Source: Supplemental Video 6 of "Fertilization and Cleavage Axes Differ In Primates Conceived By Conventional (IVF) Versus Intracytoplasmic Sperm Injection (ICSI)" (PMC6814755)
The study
The authors use multi-plane time-lapse microscopy and immunostaining of macaque and baboon zygotes, made by conventional IVF or by injecting a sperm into the oocyte (ICSI), to study pronuclear behaviour and the first division.

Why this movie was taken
It belongs to the experiments marking the sperm injection site. A baboon ICSI zygote is filmed in transmitted light (Hoffman modulation contrast, x20), from 11.5 h after injection. Two lectin (PHA)-coated fluorescent beads are attached to the outer egg membrane: a 5-µm bead at the microinjection point (white arrow, ICSI MIP) and a 3-µm control bead at another cortical site (green arrow). The beads appear here as small dark spots, not as fluorescence. Other labels: female pronucleus (pink, FPn), male pronucleus (blue, MPn), polar bodies (black, Pb's; they mark the animal pole) and cleavage. Single panel, 14 frames; no clock or scale bar is visible in the frames seen, and the frame interval is not known and may vary.

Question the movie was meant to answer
Where does the first cleavage furrow start and pass relative to the pronuclei, the polar bodies and the sperm injection site, and do the beads move?

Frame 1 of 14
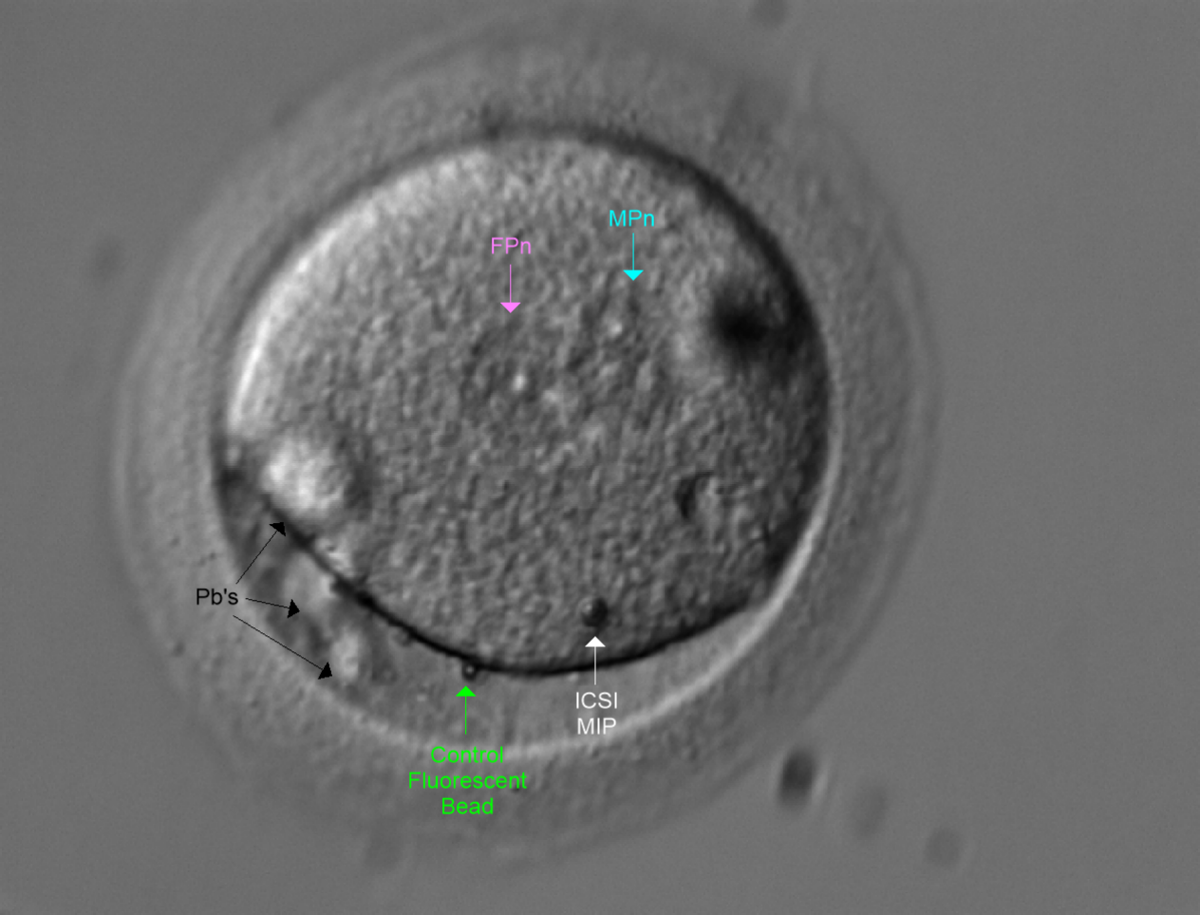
This baboon egg has been fertilized but is still one cell, at the pronuclear stage, with the maternal and paternal genomes in separate nuclei. The two marked pronuclei lie close together in the granular cytoplasm, the female on the side nearer the polar bodies. Their outlines are faint, but small refractile bodies within them are probably nucleolar precursors. In primates generally, the sperm brings the centriole that organizes the microtubule aster, which draws the pronuclei together. Their envelopes then break down, a shared spindle forms, and signals from it direct an actomyosin ring to cleave the egg.

The zona pellucida encloses the zygote, and the polar bodies in the perivitelline space mark the animal pole, where meiosis discarded maternal chromosomes. Three are labelled, so the first has probably divided or fragmented.

The experiment asks which landmark predicts the furrow: pronuclei, polar bodies or sperm entry site. PHA lectin holds the beads to surface glycoproteins, so they can also report cortical movement. The control bead sits in profile on the egg's margin, nearer the polar bodies; the injection-site bead overlies the cytoplasm just inside the outline, so it is probably on the surface above or below the focal plane. No furrow indents the cortex yet.

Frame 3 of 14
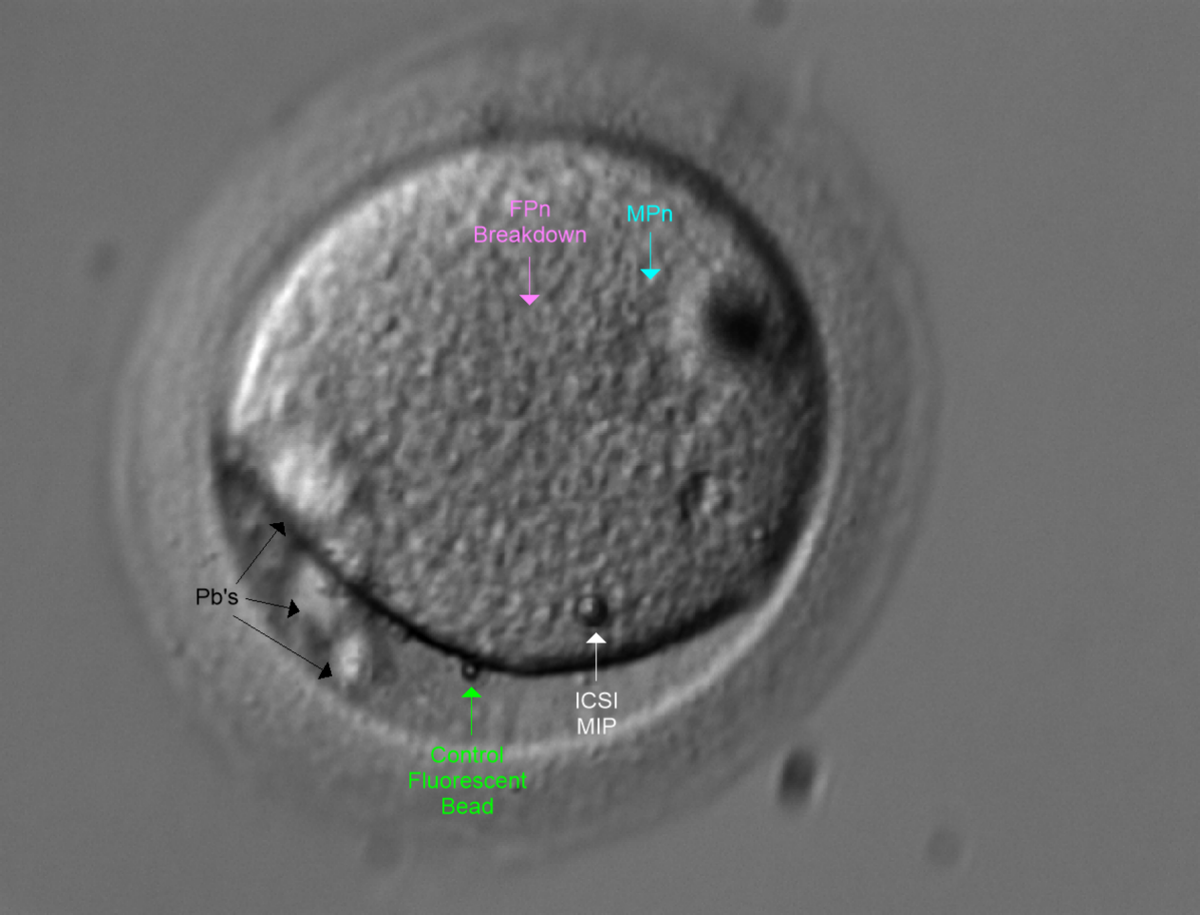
The zygote is entering its first mitosis, and the female pronucleus is breaking down first. Before it did so, the refractile bodies, probably nucleolar precursors, gathered toward the border between the two pronuclei. In human zygotes, similar clustering accompanies chromatin gathering at this interface and is needed to unite the two genomes reliably (PMC9853468); dynein moving along microtubules is a likely carrier, which would place the genomes close together for spindle assembly.

The female pronucleus's outline and bodies then vanished into evenly granular cytoplasm. In other cells, CDK1–cyclin B drives this by phosphorylating lamins and pore proteins, so the envelope opens to microtubules and nucleoli disassemble. The male pronucleus is still labelled as intact, suggesting slightly asynchronous breakdown, but only a faint, smoother patch remains there. The focal plane also seems to have shifted, so the annotation is stronger evidence for the order than the image alone.

Both beads hold nearly the same cortical positions and no furrow has formed, so nuclear breakdown has caused no obvious cortical flow at these sites.

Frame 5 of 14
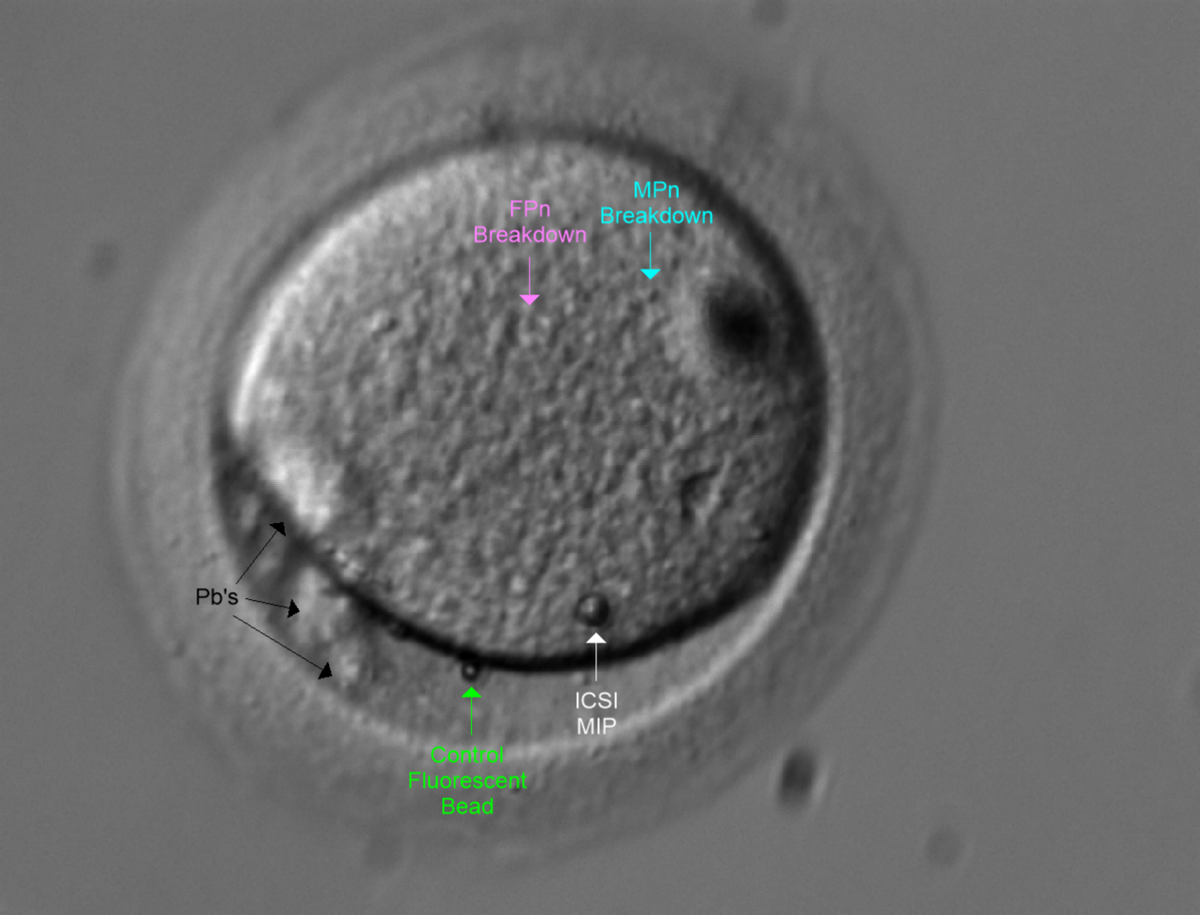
The zygote has now lost both pronuclei and is in its first mitosis, with the two parental genomes released into a common cytoplasm. The male pronucleus is marked as broken down one frame after the female, and the smoother patch at its site has given way to the same granular cytoplasm. This supports a short lag between them. The cause is unknown; chromatin or envelope differences could make one pronucleus slower to respond to the same CDK1 rise.

Microtubules are probably now capturing both sets of chromosomes and building the spindle, though neither is resolved in these optics. In mouse and bovine zygotes, each genome can first assemble its own spindle before the two align, so entering one cytoplasm need not mean immediate mixing.

The granules have rearranged, yet both beads stay in place and the cortex remains unfurrowed. That fits a cell still before cytokinesis, since furrow signalling normally waits for anaphase, when CDK1 activity falls.

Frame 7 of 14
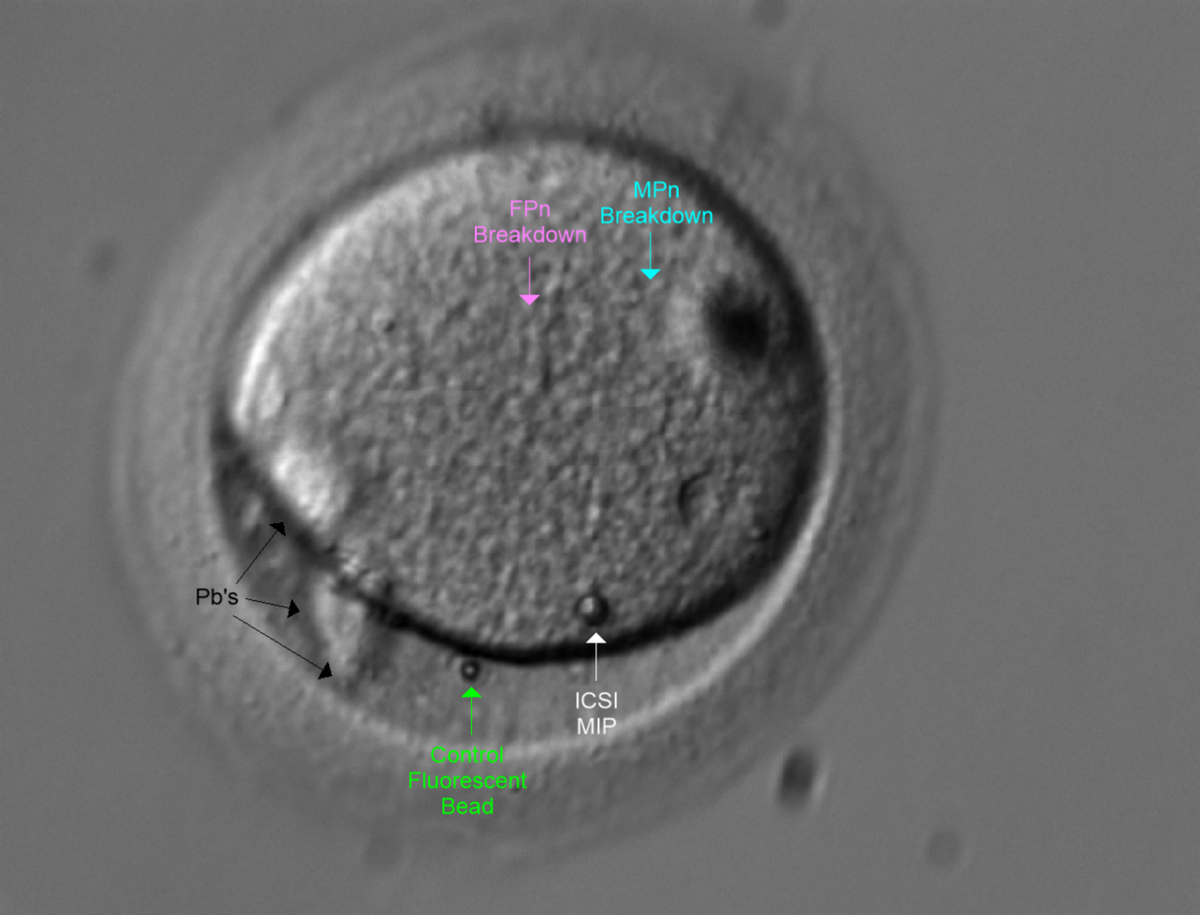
The zygote is still in mitosis without a definite furrow, but its cortex has drawn inward on the side carrying the two beads. The retreat is gradual, building on slight shifts since pronuclear breakdown, and now amounts to roughly 2–3 µm, judged against the 5-µm bead. It is strongest from the control bead past the injection-site bead, while the margin right beside the polar bodies hardly moves, although the polar body material there looks more elongated. This could be cortical tension rising as the cell approaches anaphase, but a small rotation or focus shift could look similar. Chromosomes are not resolved, so the mitotic stage remains a guess.

The control bead barely moves as the margin retreats, leaving a narrow gap. It may be held by a thin membrane tether or attached outside the focal plane; detachment is also possible. The injection-site bead also holds its position while the margin beside it draws in, so the shape change has not visibly carried that patch of surface along.

The central cytoplasm keeps the same granularity as in the preceding frames, so any redistribution of organelles around a spindle is not visible here.

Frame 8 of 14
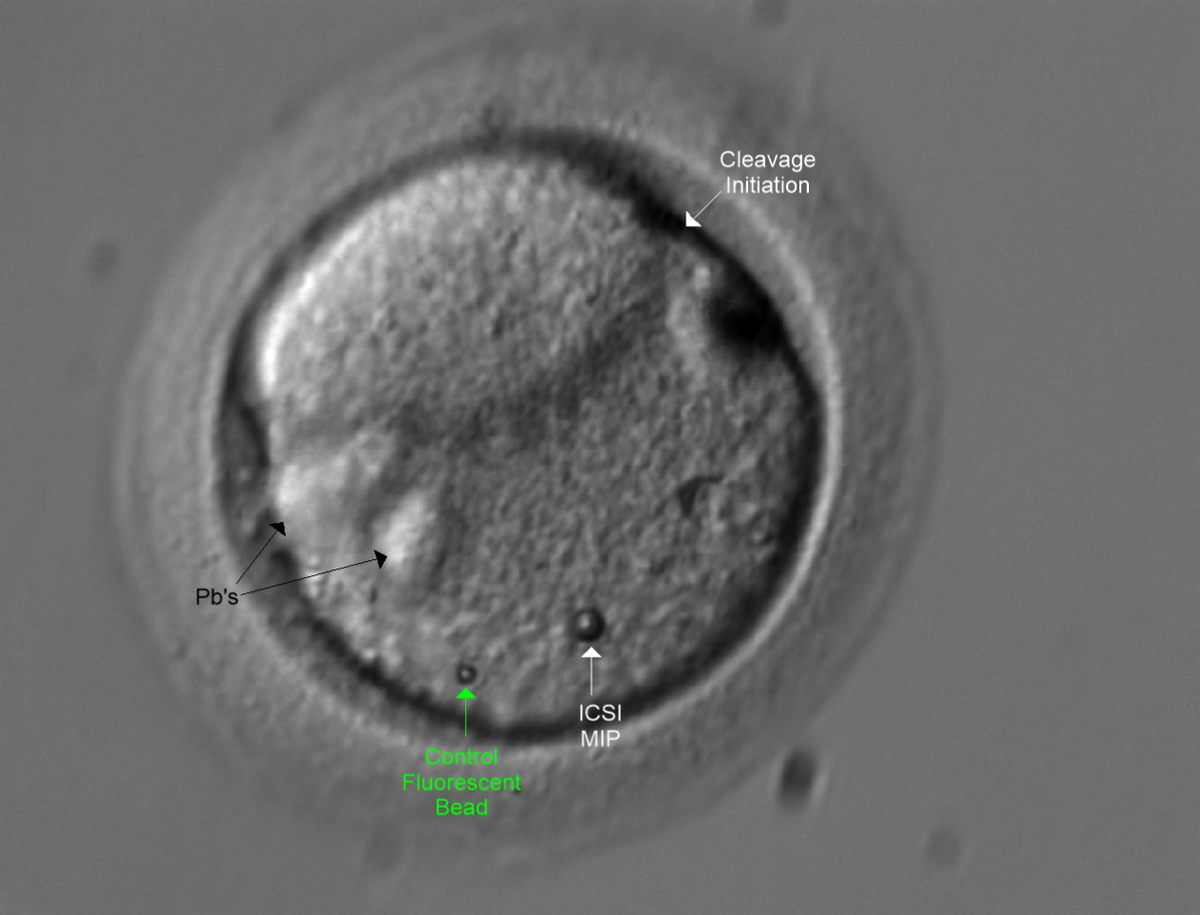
The zygote has begun cytokinesis. The marked furrow starts on the side roughly opposite the polar bodies, near where the male pronucleus broke down and away from both beads. The cortex flattens there and leaves the zona, while a shaded groove runs across the cell toward the polar bodies, close to the former pronuclear region and roughly parallel to the line between the pronuclei. Anaphase has probably begun: in other animal cells, the central spindle and astral microtubules activate RhoA at the equator, assembling actomyosin that pulls in the membrane.

One polar body now appears over the cytoplasm beside the groove, perhaps drawn inward by local cortical deformation or cell rotation. The margin retreat seen earlier has reversed, so it was not simply the start of this furrow. The cell's outline now extends past the control bead, which barely moved; it may remain attached or be lodged against the zona. The injection-site bead shifts only slightly, so neither bead is being swept into the furrow.

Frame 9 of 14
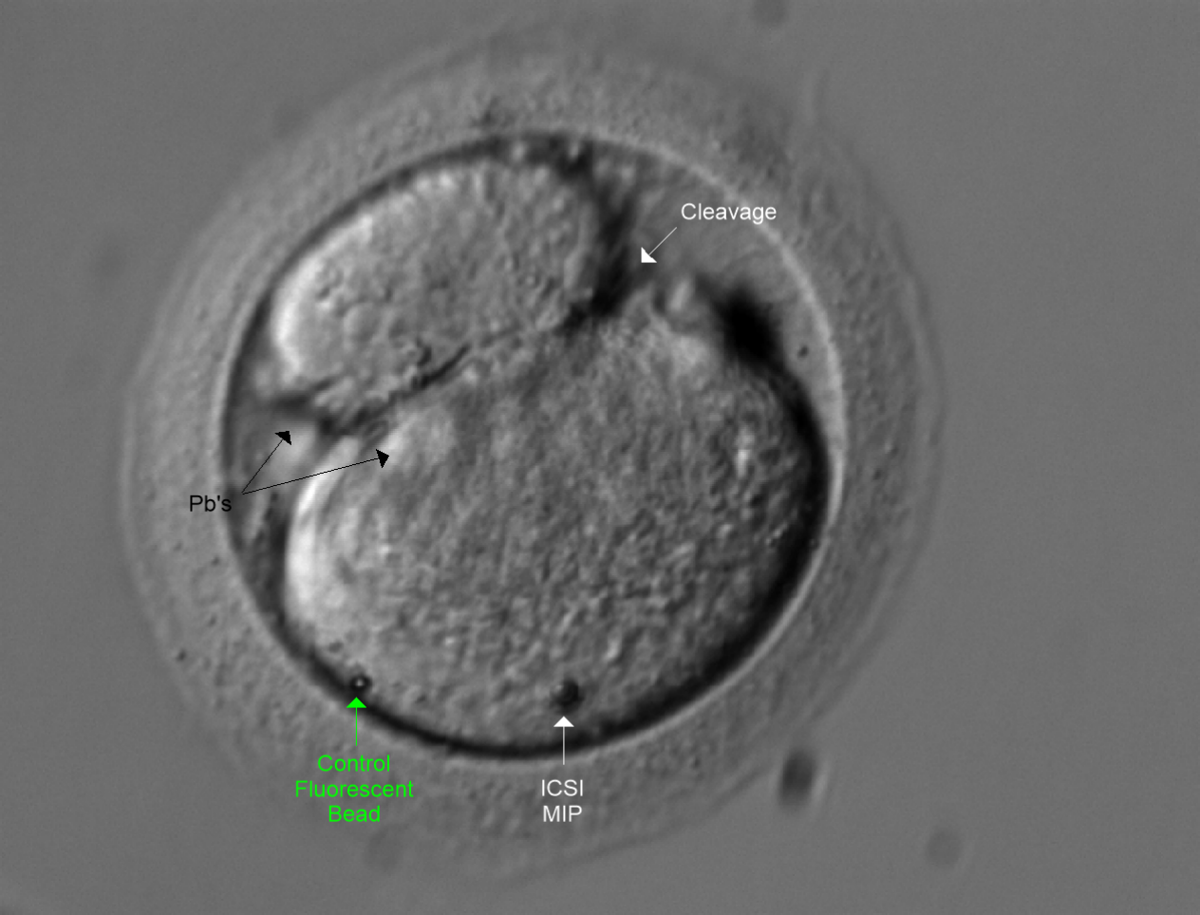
The zygote has carried its furrow across, so two blastomeres are now outlined. The deepest cleft lies at the marked initiation side, and the boundary runs through the former pronuclear region to a second notch beside the polar bodies. An actomyosin ring is probably constricting while new membrane is added. The fine, dark folds near the polar bodies may be wrinkled membrane around the closing ring. A thin cytoplasmic bridge could still join the daughters, since abscission cannot be resolved here. One daughter looks smaller, but tilt or overlap could exaggerate this.

Both beads stay on the larger-looking daughter, well away from the furrow, yet they have moved. The control bead shifts along the margin toward the polar bodies, the injection-site bead moves outward, and their separation widens. The polar bodies shift in the same rotational sense, so the daughter has probably rolled as it rounded, perhaps with cortical stretching. The control bead's travel makes my earlier suggestion that it was lodged against the zona unlikely.

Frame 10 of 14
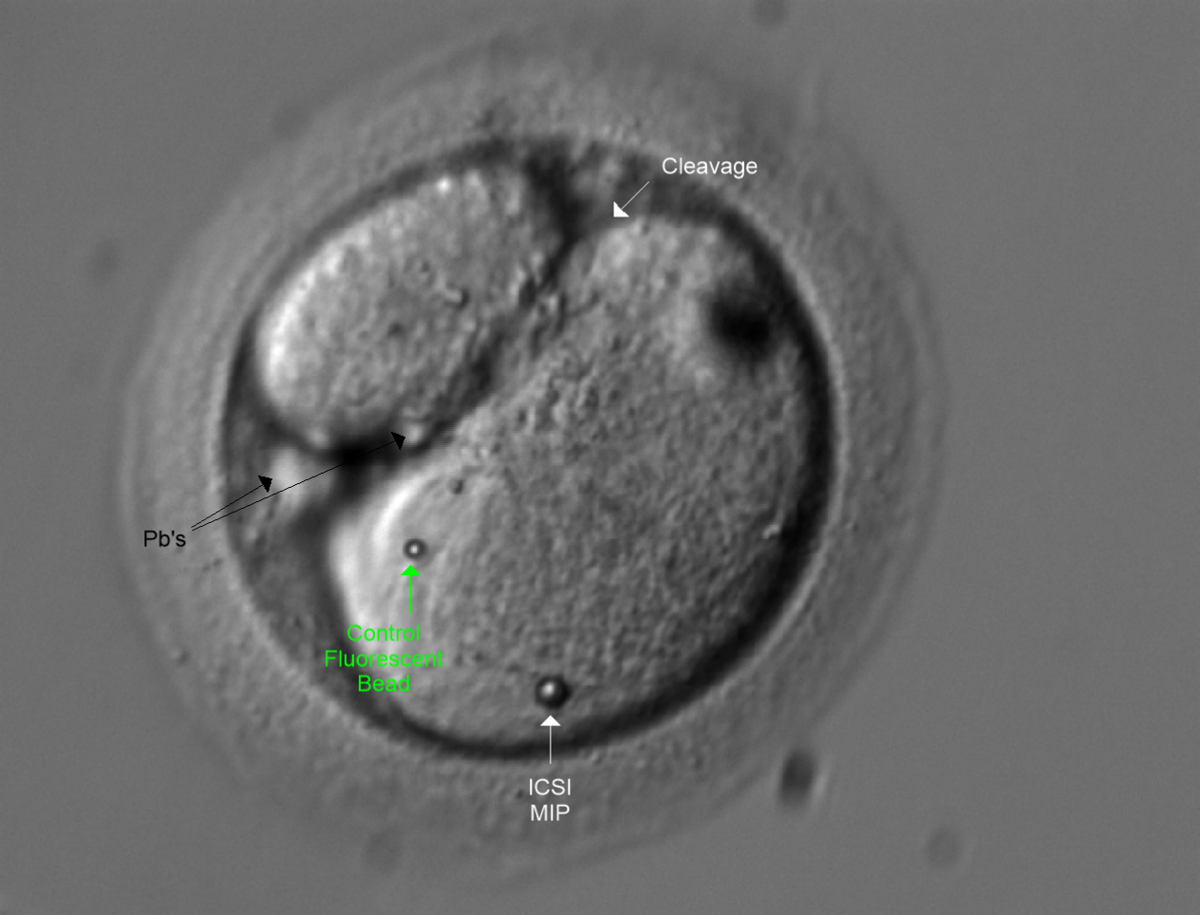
The zygote now has two clearly outlined cells, but the border between them is still being remodelled. The smaller-looking daughter has rounded into an oval, and the long dark folds near the polar bodies have gone. A coarser, crumpled texture now lies along the border on the larger daughter, probably surface membrane gathered beside the furrow. A deep notch holding polar body material separates the cells at the animal-pole end, and the larger daughter has bulged into the space at the initiation side. Probably the ring is still constricting while cortical tension reshapes each cell; how far it has closed cannot be seen.

The surface is clearly moving now. The control bead has left the margin and travelled far over the larger daughter toward the notch, while the injection-site bead barely shifts. Rolling within the image plane, as I proposed last time, cannot explain both: either the cell turned about an axis near the injection site, or cortex flowed locally toward the furrow, as in other dividing cells. Curved ridges beside the control bead could be gathered membrane, favouring flow. The injection site remains well away from the cleavage plane.

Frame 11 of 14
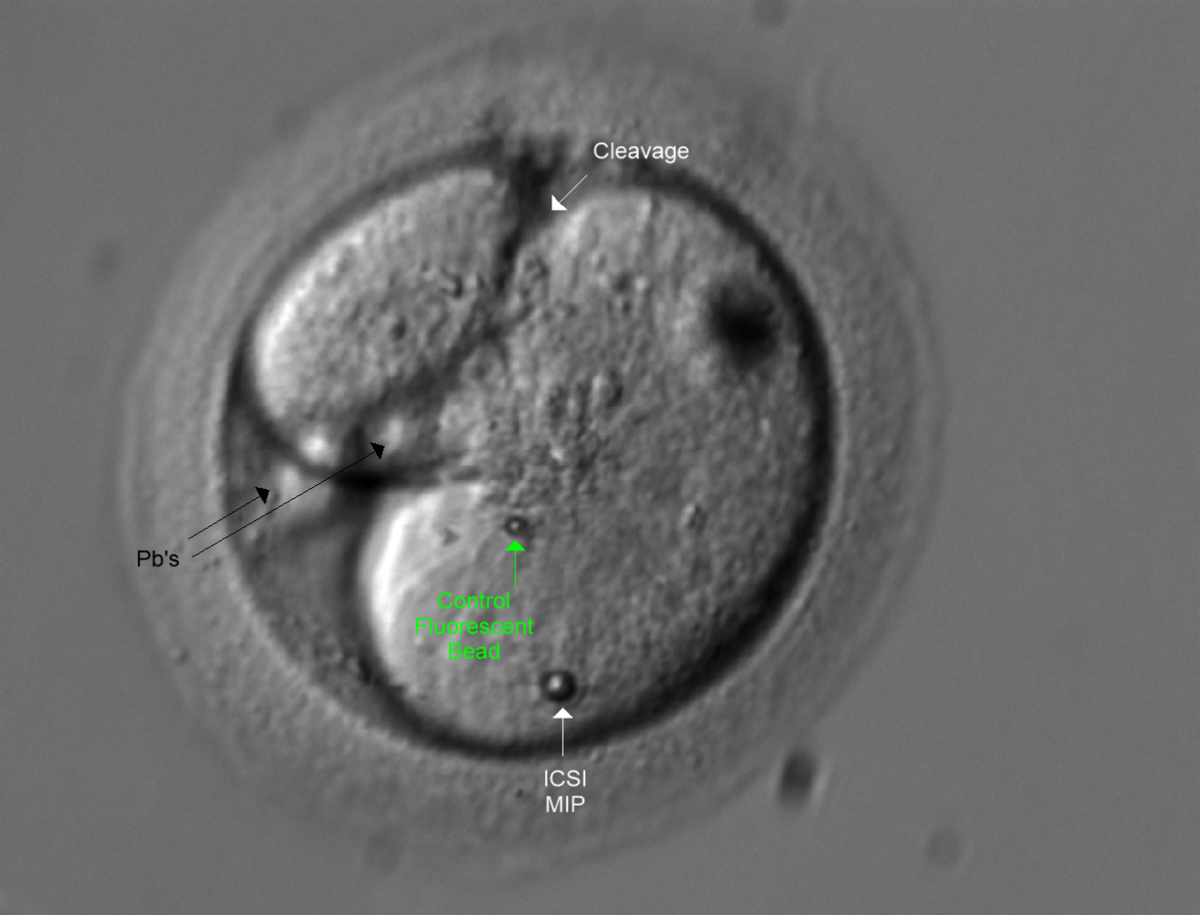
The embryo is still reshaping strongly, so its two outlined cells have not yet settled into a finished division. A sharp cleft now runs from the polar body notch deep into what looked like the larger daughter, and the lobe below it has pulled further from the zona and rounded. Meanwhile, the smaller-looking cell has narrowed and its border has become less even. The cleft could be the main furrow seen obliquely as the daughters tilt over each other, a transient fold of contracting cortex, or an additional furrow; this frame cannot separate these.

The control bead has travelled inward again and now sits close to the cleft's inner end, beside a patch of coarse, crumpled texture that may be gathered membrane. The injection-site bead shifts only slightly, and the polar bodies remain at the notch, so the whole embryo has not simply rotated in plane. Cortical flow toward the furrow fits well, although turning of this cell about an axis near the injection site remains possible.

